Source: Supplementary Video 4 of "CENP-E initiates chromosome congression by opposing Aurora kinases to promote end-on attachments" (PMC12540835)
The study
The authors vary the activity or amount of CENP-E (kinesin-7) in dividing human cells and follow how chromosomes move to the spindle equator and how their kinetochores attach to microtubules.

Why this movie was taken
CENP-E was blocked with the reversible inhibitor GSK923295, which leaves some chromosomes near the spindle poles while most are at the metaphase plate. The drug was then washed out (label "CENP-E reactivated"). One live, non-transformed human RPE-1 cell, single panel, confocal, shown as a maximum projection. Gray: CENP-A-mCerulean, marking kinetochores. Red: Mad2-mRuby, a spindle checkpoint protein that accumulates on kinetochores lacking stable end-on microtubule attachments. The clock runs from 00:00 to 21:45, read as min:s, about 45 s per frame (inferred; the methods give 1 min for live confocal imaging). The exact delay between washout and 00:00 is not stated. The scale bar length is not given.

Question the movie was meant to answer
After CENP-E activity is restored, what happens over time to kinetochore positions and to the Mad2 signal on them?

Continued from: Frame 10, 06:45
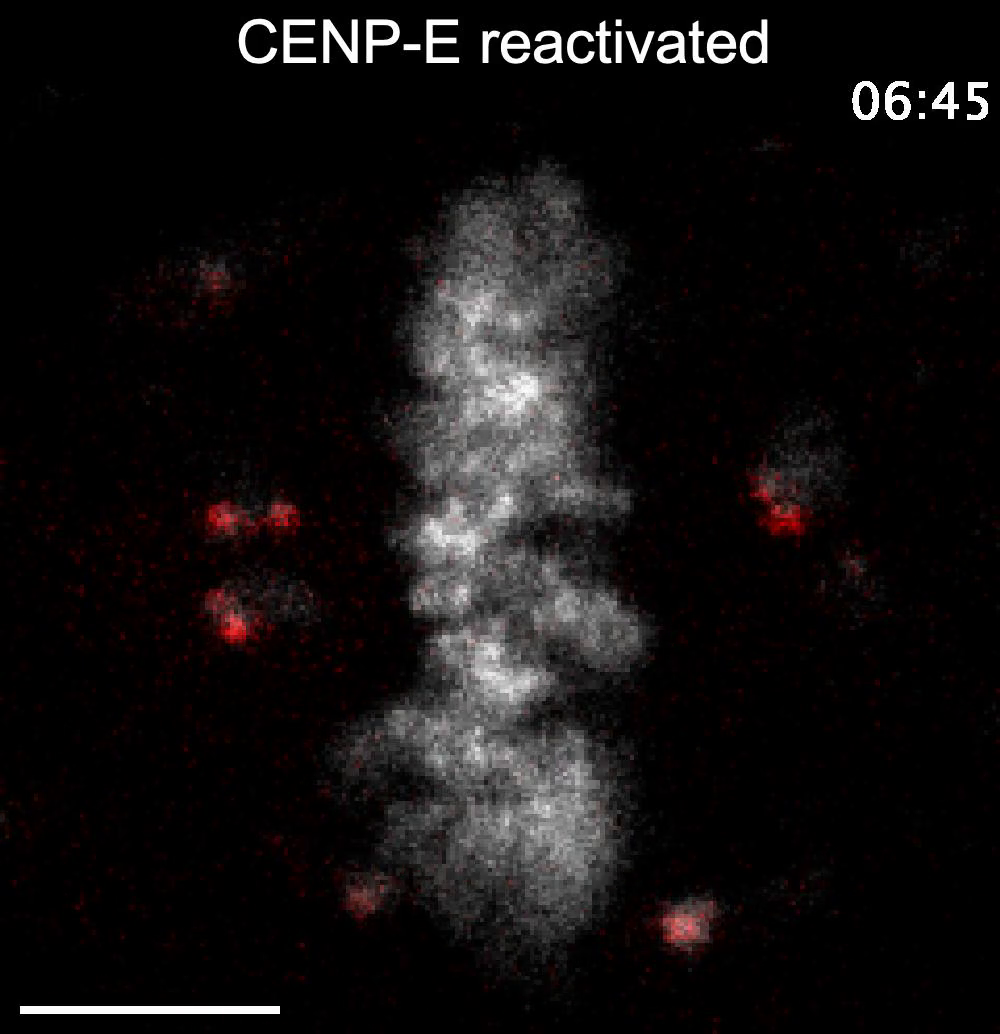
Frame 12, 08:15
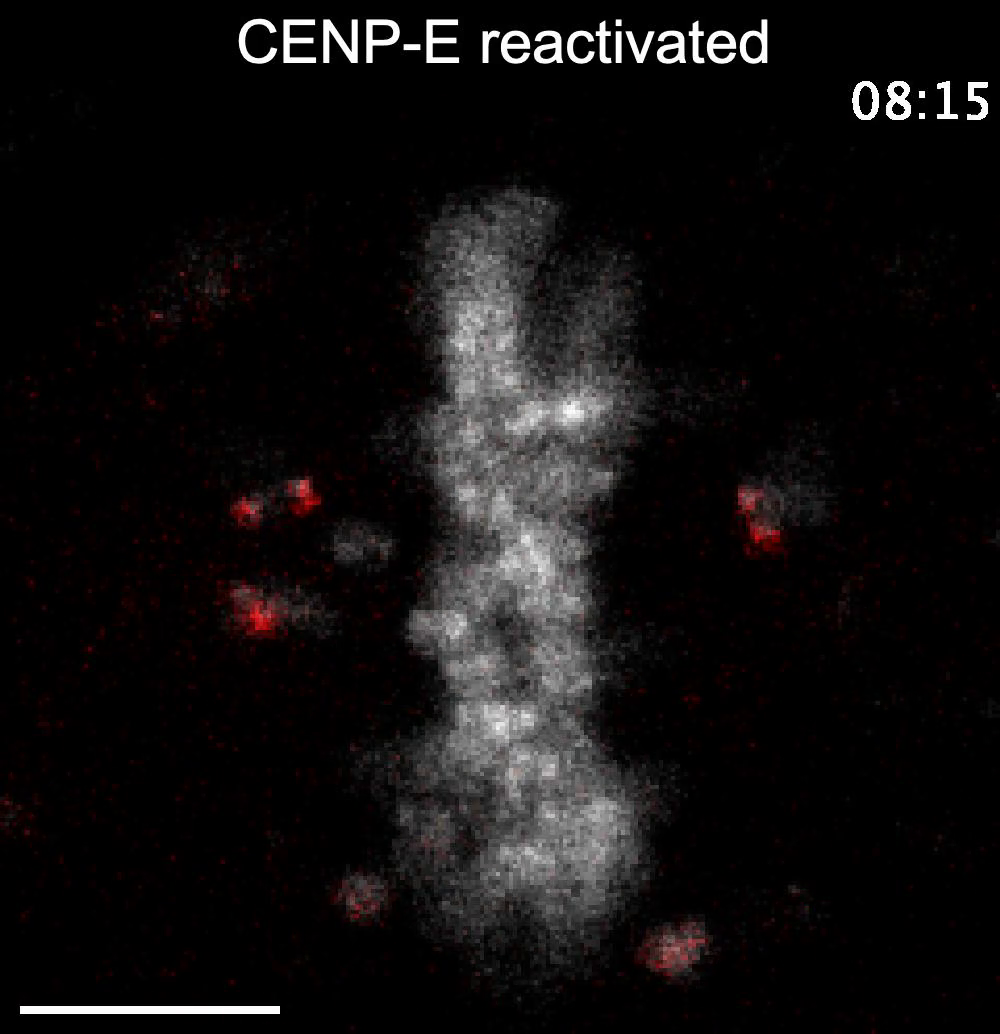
Congression resumes at the first pole in a burst and then pauses. Both Mad2-positive pairs step equatorward by similar amounts, then hold or slip slightly back while the leading pair tilts. Neither off-axis kinetochore moves inward with them, so whole-spindle drift is unlikely, although an inward shift of that pole is still possible. The opposite pair, which had slipped back, moves inward mainly later. This fits intermittent CENP-E transport on separate microtubule groups.

Mad2 on all three pairs means stable end-on attachment still lags behind movement. The signal is, however, fading on the off-axis kinetochores and in the cytoplasm too, faster than CENP-A, so bleaching of the Mad2 reporter is the simplest cause and weaker Mad2 alone no longer shows attachment. The stalled chromosome is now barely detectable.

A nearly Mad2-free CENP-A pair appears between the first pole's pairs and the plate, close to an earlier plate bulge. It is probably an attached chromosome making a poleward oscillation, or one entering focus. One plate end forks; with the rest unsplit and Mad2 persisting, this is unlikely to be anaphase.

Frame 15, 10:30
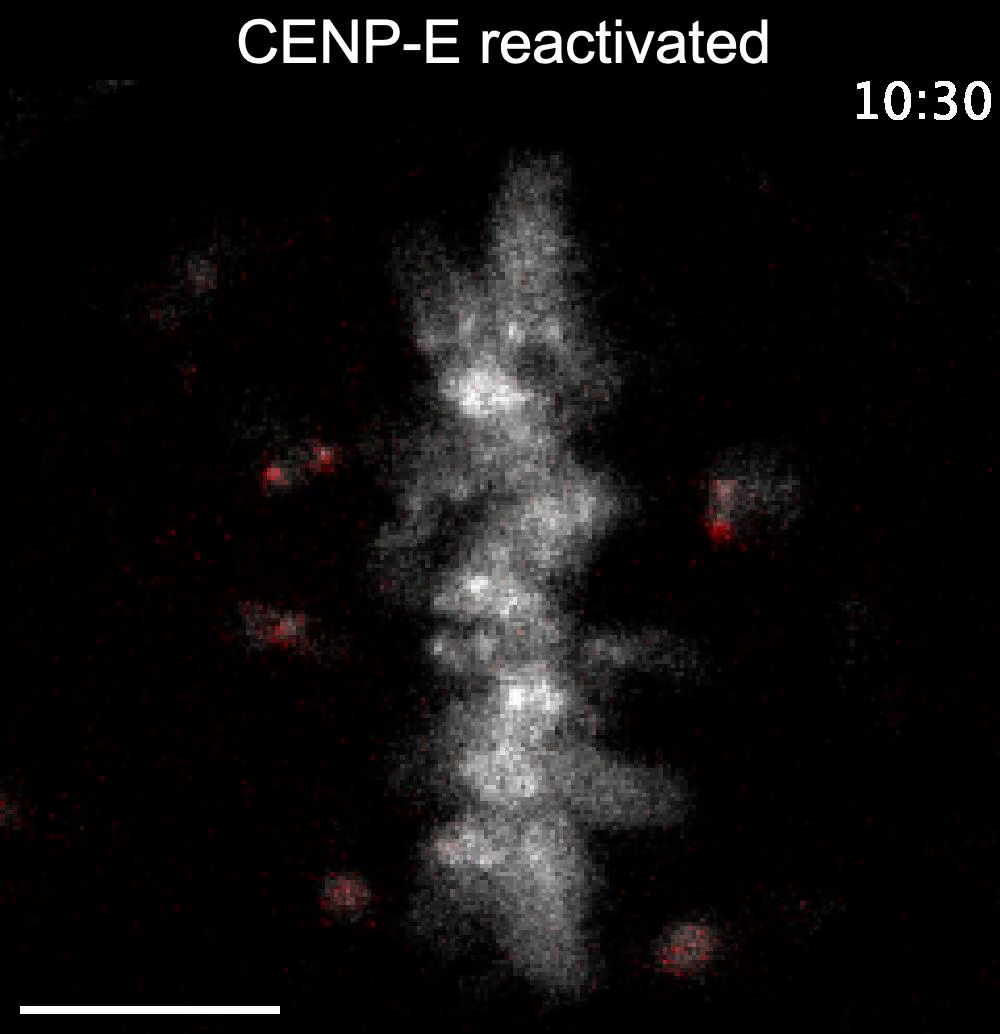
Chromosomes from both poles now move toward the equator together, the strongest sign so far of individually driven congression. The first pair advances in small, fairly even steps, and the opposite pair also keeps stepping inward. The second chromosome at the first pole moves early, then nearly stalls. The two off-axis kinetochores drift slightly outward or hold, so spindle rocking cannot explain this. The first pole's two chromosomes also spread apart sideways, which weakens my shared-bundle idea; CENP-E probably walks each along different microtubules.

Mad2 remains on all three pairs. It fades on both first-pole chromosomes by about half, on the moving one as much as on the stalled one, and less on the opposite pair; one off-axis kinetochore fades too. A change this widely shared is mostly bleaching, so no single chromosome can be said to gain end-on attachment here.

The isolated Mad2-free pair is lost into the plate's edge, supporting oscillation. Two Mad2-free extensions emerge on the plate's opposite face, probably attached chromosomes on poleward excursions or coming into focus.

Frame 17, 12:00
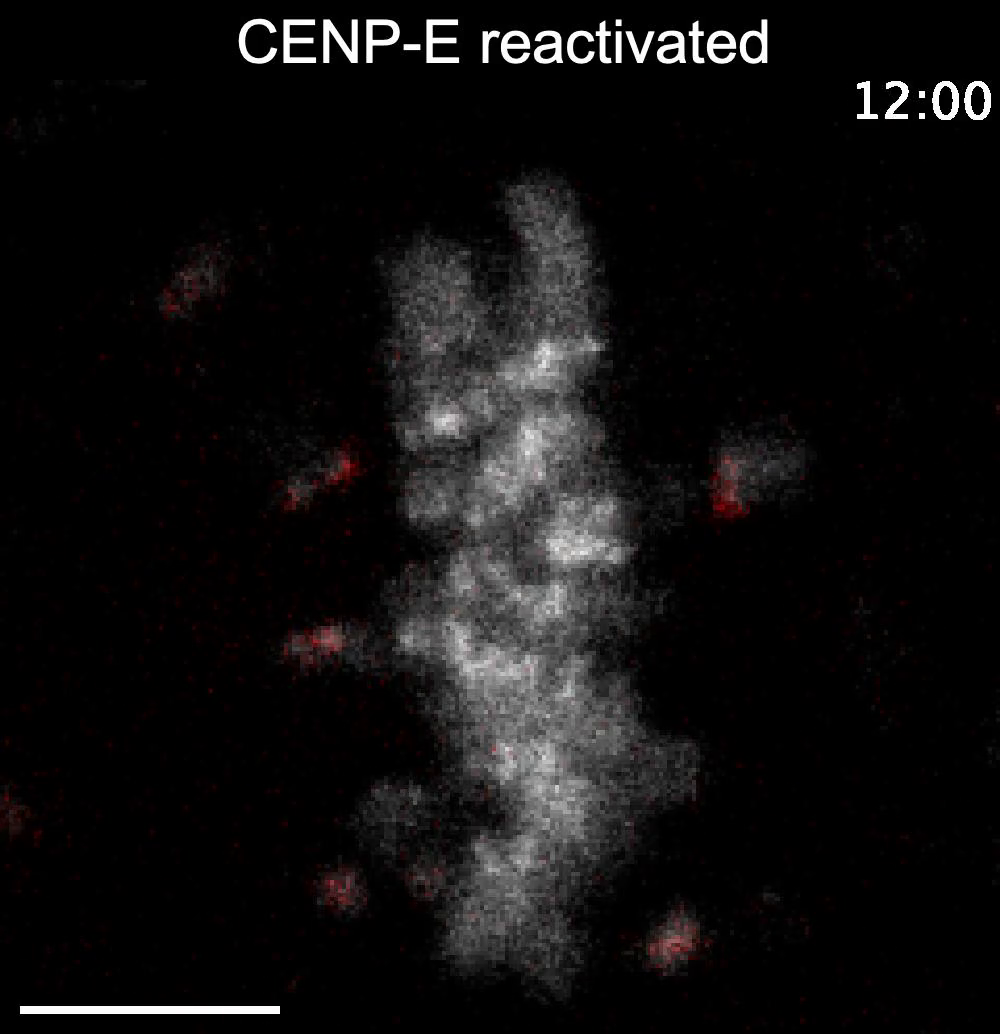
The second chromosome at the first pole resumes congression while the others falter. It resolves into two Mad2-positive sisters lying along the spindle axis, the brighter one leading, advances in two consecutive steps and nearly reaches the plate's edge. The first pair takes one step of similar size, then holds, and the opposite pair shifts sideways without moving inward. The off-axis kinetochores barely move, so CENP-E probably transports each chromosome in runs that depend on its own microtubule contacts.

Mad2 persists on the second chromosome and on both sisters of the opposite pair close to the equator, so the checkpoint is probably still active. In the first pair the outer sister's Mad2 drops at the end while its partner's holds; bleaching would dim both, so this sister may be starting to attach, although one frame is weak evidence.

Nearly Mad2-free CENP-A signals separate from the plate and rejoin it on both faces, supporting oscillation of attached chromosomes. Near one plate end, a small CENP-A focus with faint Mad2 appears, perhaps a weakly attached kinetochore or one entering focus.

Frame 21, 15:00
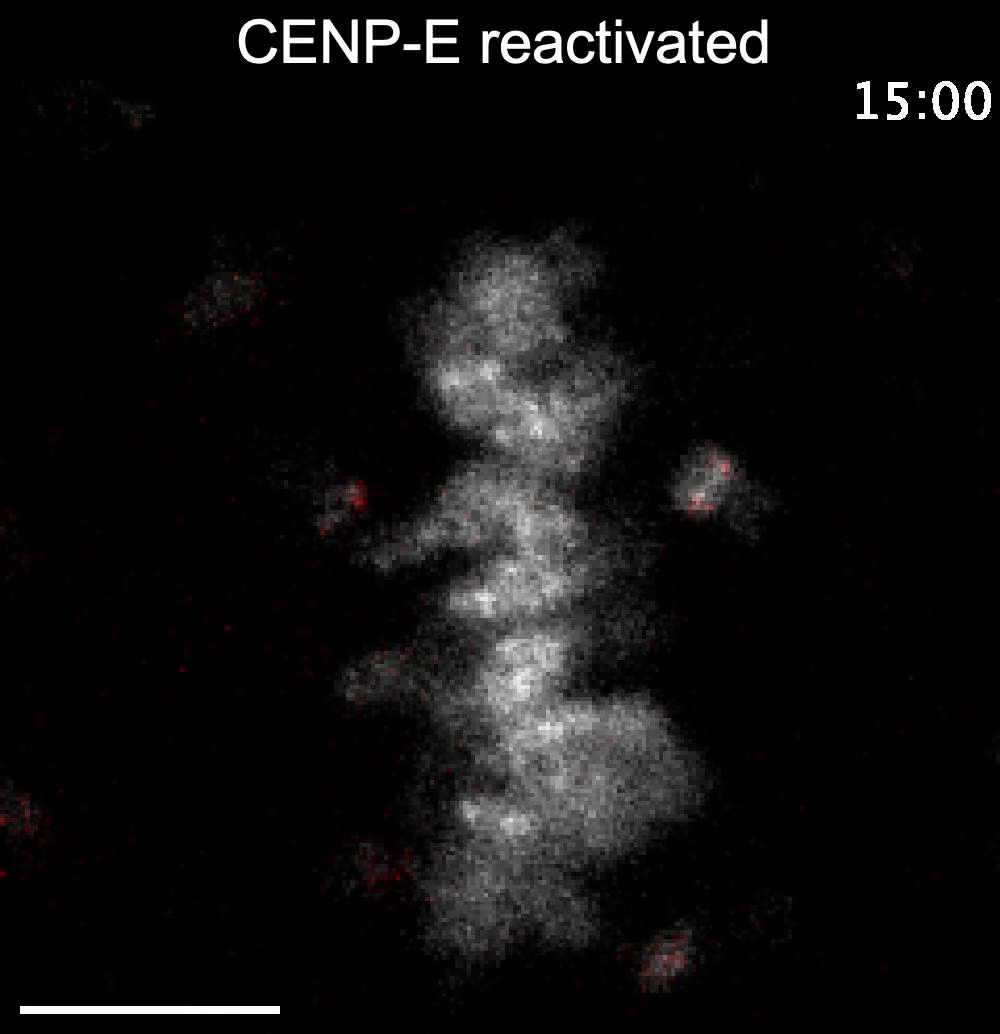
One chromosome from the first pole is probably gaining stable end-on attachment just before it joins the plate. Its kinetochores, whose CENP-A nearly touches the plate's edge, still carry strong Mad2 at first. Between 12:45 and 13:30 that Mad2 roughly halves in one step while CENP-A there stays constant, and it then fades further as the chromosome edges inward. The off-axis kinetochore at the plate's end loses far less over the same step, so bleaching alone cannot explain it.

The neighbouring chromosome barely advances. Its plate-facing kinetochore keeps bright Mad2 while its outer sister has little, perhaps because the sisters attach at different times; bleaching cannot make sisters differ. The opposite pair holds, then takes a small inward step and turns. It comes into sharper focus, with both CENP-A spots brighter. Its Mad2 falls only slightly more than on the off-axis kinetochores, so a change in attachment is not shown.

The off-axis kinetochore on the first pole's side moves slightly inward and dims; the one at the opposite plate end stays Mad2-positive, so the checkpoint is probably active. Plate chromosomes keep oscillating without visible Mad2 gain.

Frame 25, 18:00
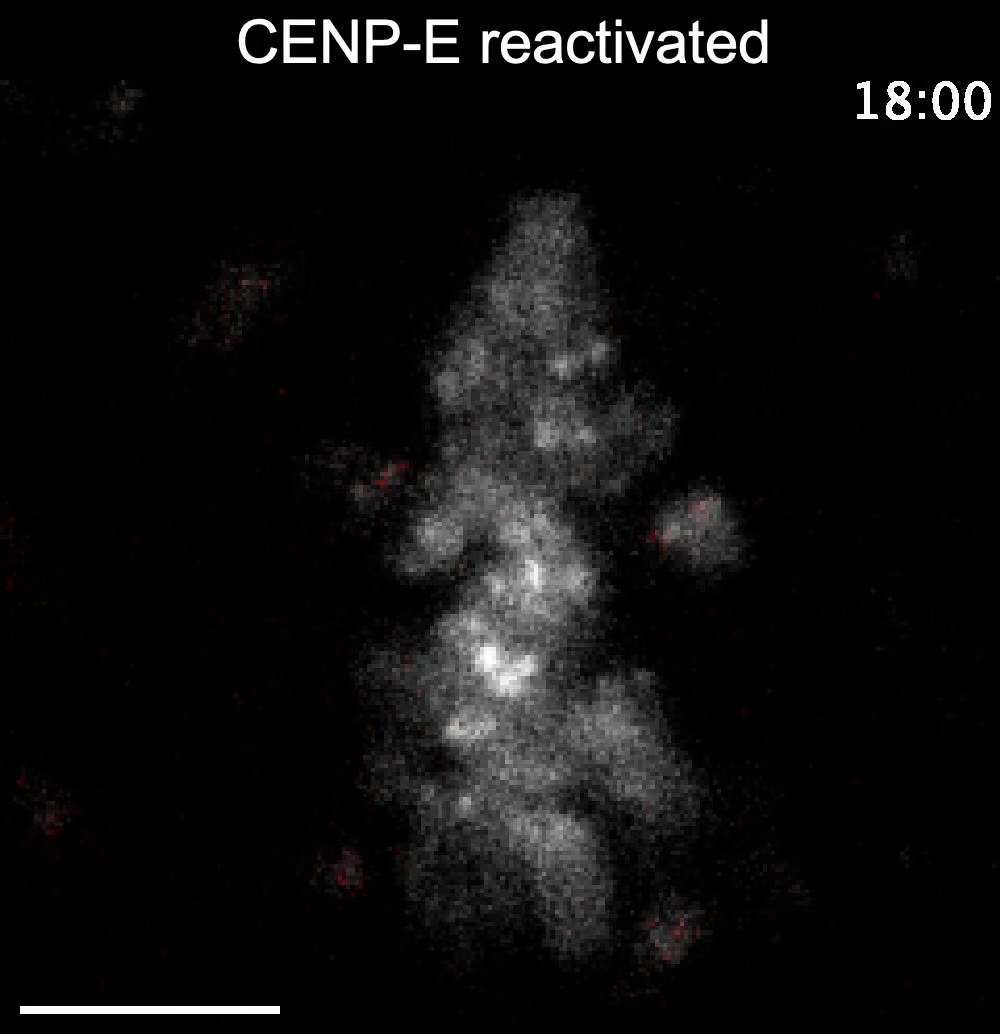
The first-pole chromosome that was losing Mad2 now appears to finish congression. Its faint remaining Mad2 fades while its CENP-A lies against the plate's edge as a diffuse mass without resolved sisters, consistent with end-on attachment completed around arrival. Overlap in the projection could mimic joining, and its kinetochores may lie inside the plate with only arm chromatin outside.

The opposite pair also moves inward with a sideways drift, then slips slightly back. Its Mad2 dims while CENP-A stays strong, but the off-axis kinetochores lose Mad2 in much the same proportion, so bleaching of the Mad2 reporter accounts for it. Mad2 is still detectable on both sisters, so neither has clearly matured its attachment.

The first pole's neighbour wavers, then steps inward late. Its plate-facing kinetochore keeps Mad2, while the outer one shows CENP-A with little Mad2, supporting unequal sister attachment. Neither off-axis kinetochore joins the plate, and weak Mad2 remains on both, so the checkpoint is probably not yet satisfied.

A Mad2-free kinetochore group leaves the plate and returns, further evidence of oscillation with attachment intact. The plate shows no anaphase separation.

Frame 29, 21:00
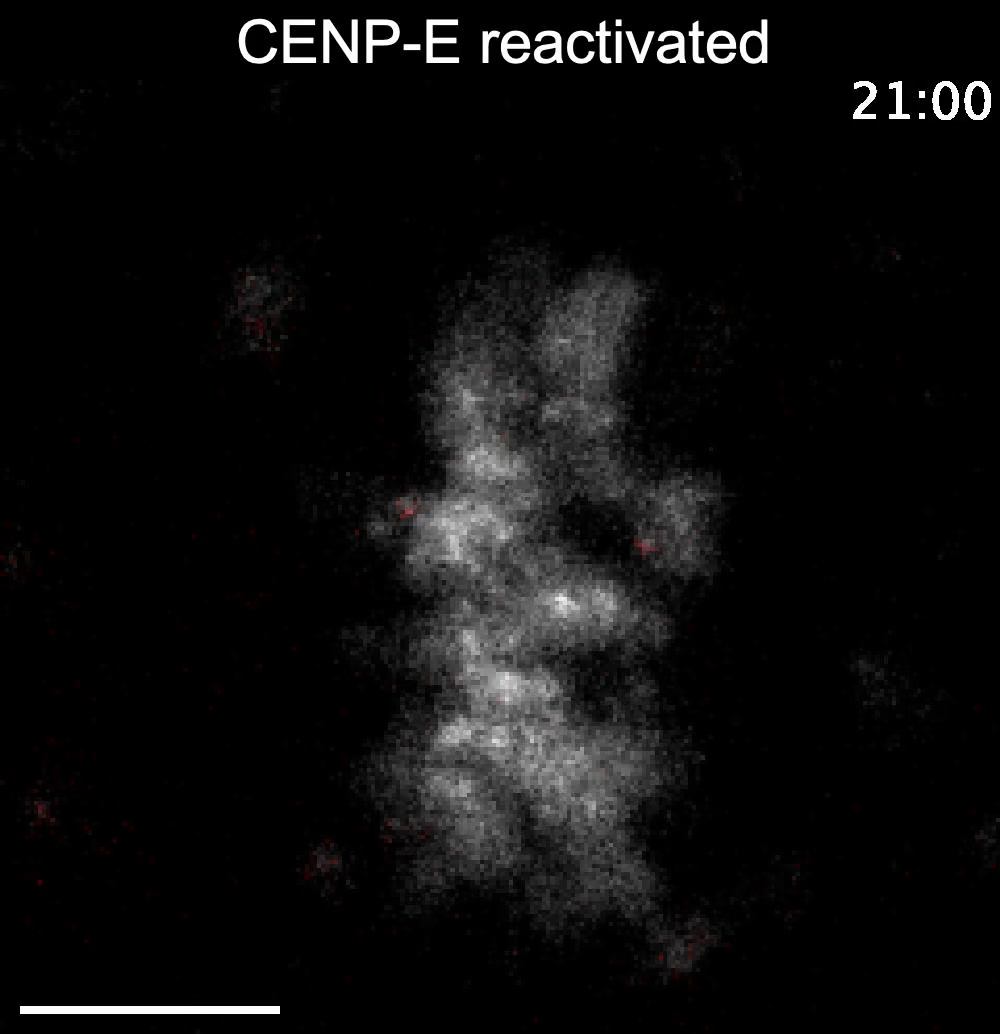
Each of the two remaining congressing chromosomes now approaches the equator with unequal sister kinetochores. In the opposite pair, Mad2 disappears from the outer sister from about 19:30, though CENP-A persists there, while a compact Mad2 focus on the plate-facing sister remains. Bleaching would dim both, so this asymmetry is probably real. The first pole's neighbour has the same asymmetry, with Mad2 still on its leading kinetochore as it nearly touches the plate. In other work, the leading kinetochore of a congressing chromosome can slide laterally along the microtubule fibre of a neighbouring aligned chromosome (PMC5372006), and Mad2 is enriched on it (PMC3748344). Here the outer sister has probably attached end-on to its nearby pole, while CENP-E carries the leading one, which still awaits microtubules from the far pole.

The neighbour creeps inward over several frames; the opposite pair makes no net gain until the last step. No Mad2 focus returns where the first chromosome joined, in keeping with stable attachment, though Mad2 is now dim everywhere.

One plate end splits into two Mad2-free arms, but the whole plate does not separate into two sets. With Mad2 persisting, this looks like chromosome rearrangement, not anaphase.

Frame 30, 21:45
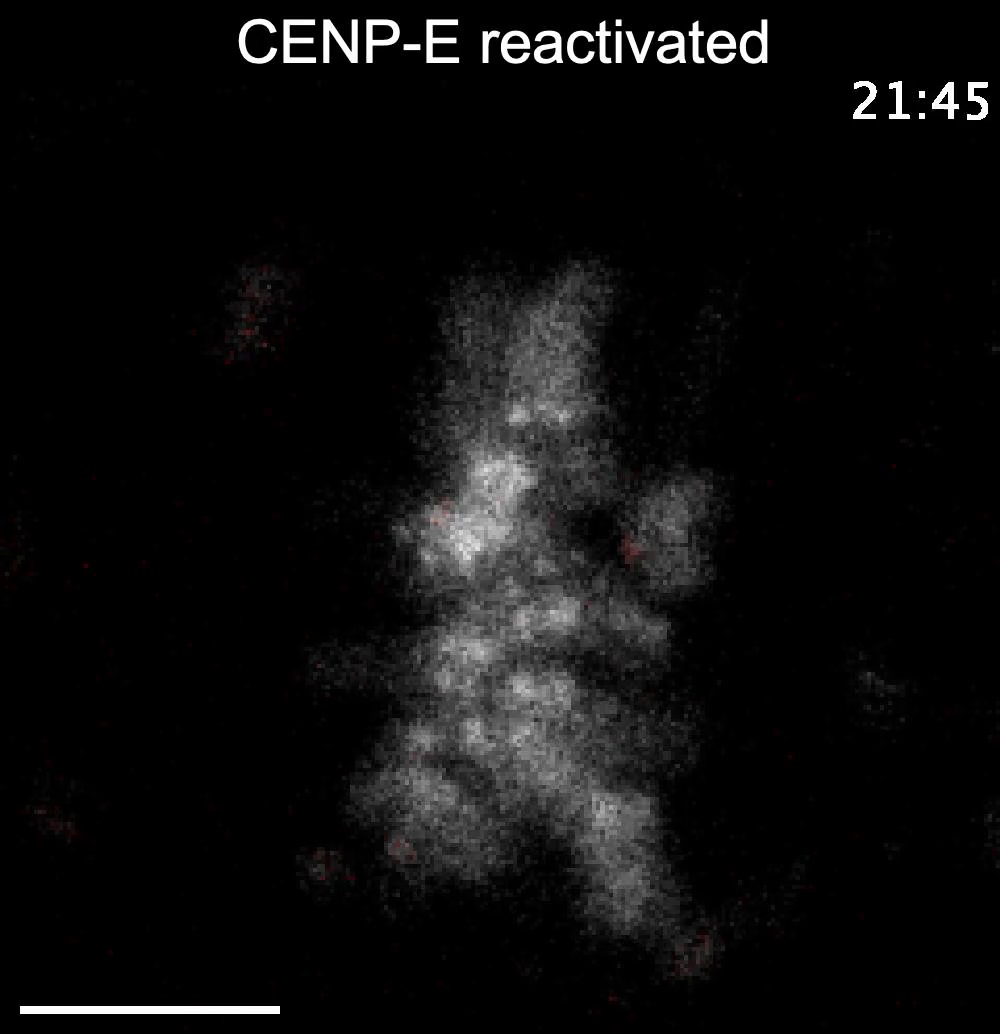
The last chromosome from the first pole now appears to reach the plate before its leading kinetochore has fully attached. That kinetochore makes a comparatively large inward step and overlaps the plate's edge, still carrying weaker Mad2. CENP-E transport onto the plate, with end-on attachment following, would fit, though projection overlap could mimic joining and mask Mad2. The opposite chromosome creeps inward but remains separate; its inner kinetochore keeps compact Mad2 while the outer CENP-A mass stays nearly Mad2-free.

Off-axis kinetochores remain faintly Mad2-positive and unaligned, and a nearby CENP-A focus with faint Mad2 becomes clearer at the plate's end. The checkpoint is therefore probably still active. The plate's earlier split narrows while its other end forks more widely, favouring rearrangement over anaphase.

Across the movie, polar chromosomes congress in uneven runs after CENP-E reactivation. Mad2 falls throughout the journey, not mainly near the plate, and it falls almost as far on kinetochores that never align, so bleaching causes much of it. One chromosome's sharp loss beside the plate and the late differences between sisters are better evidence of attachment. Recovery is incomplete and there is no inhibited control here.

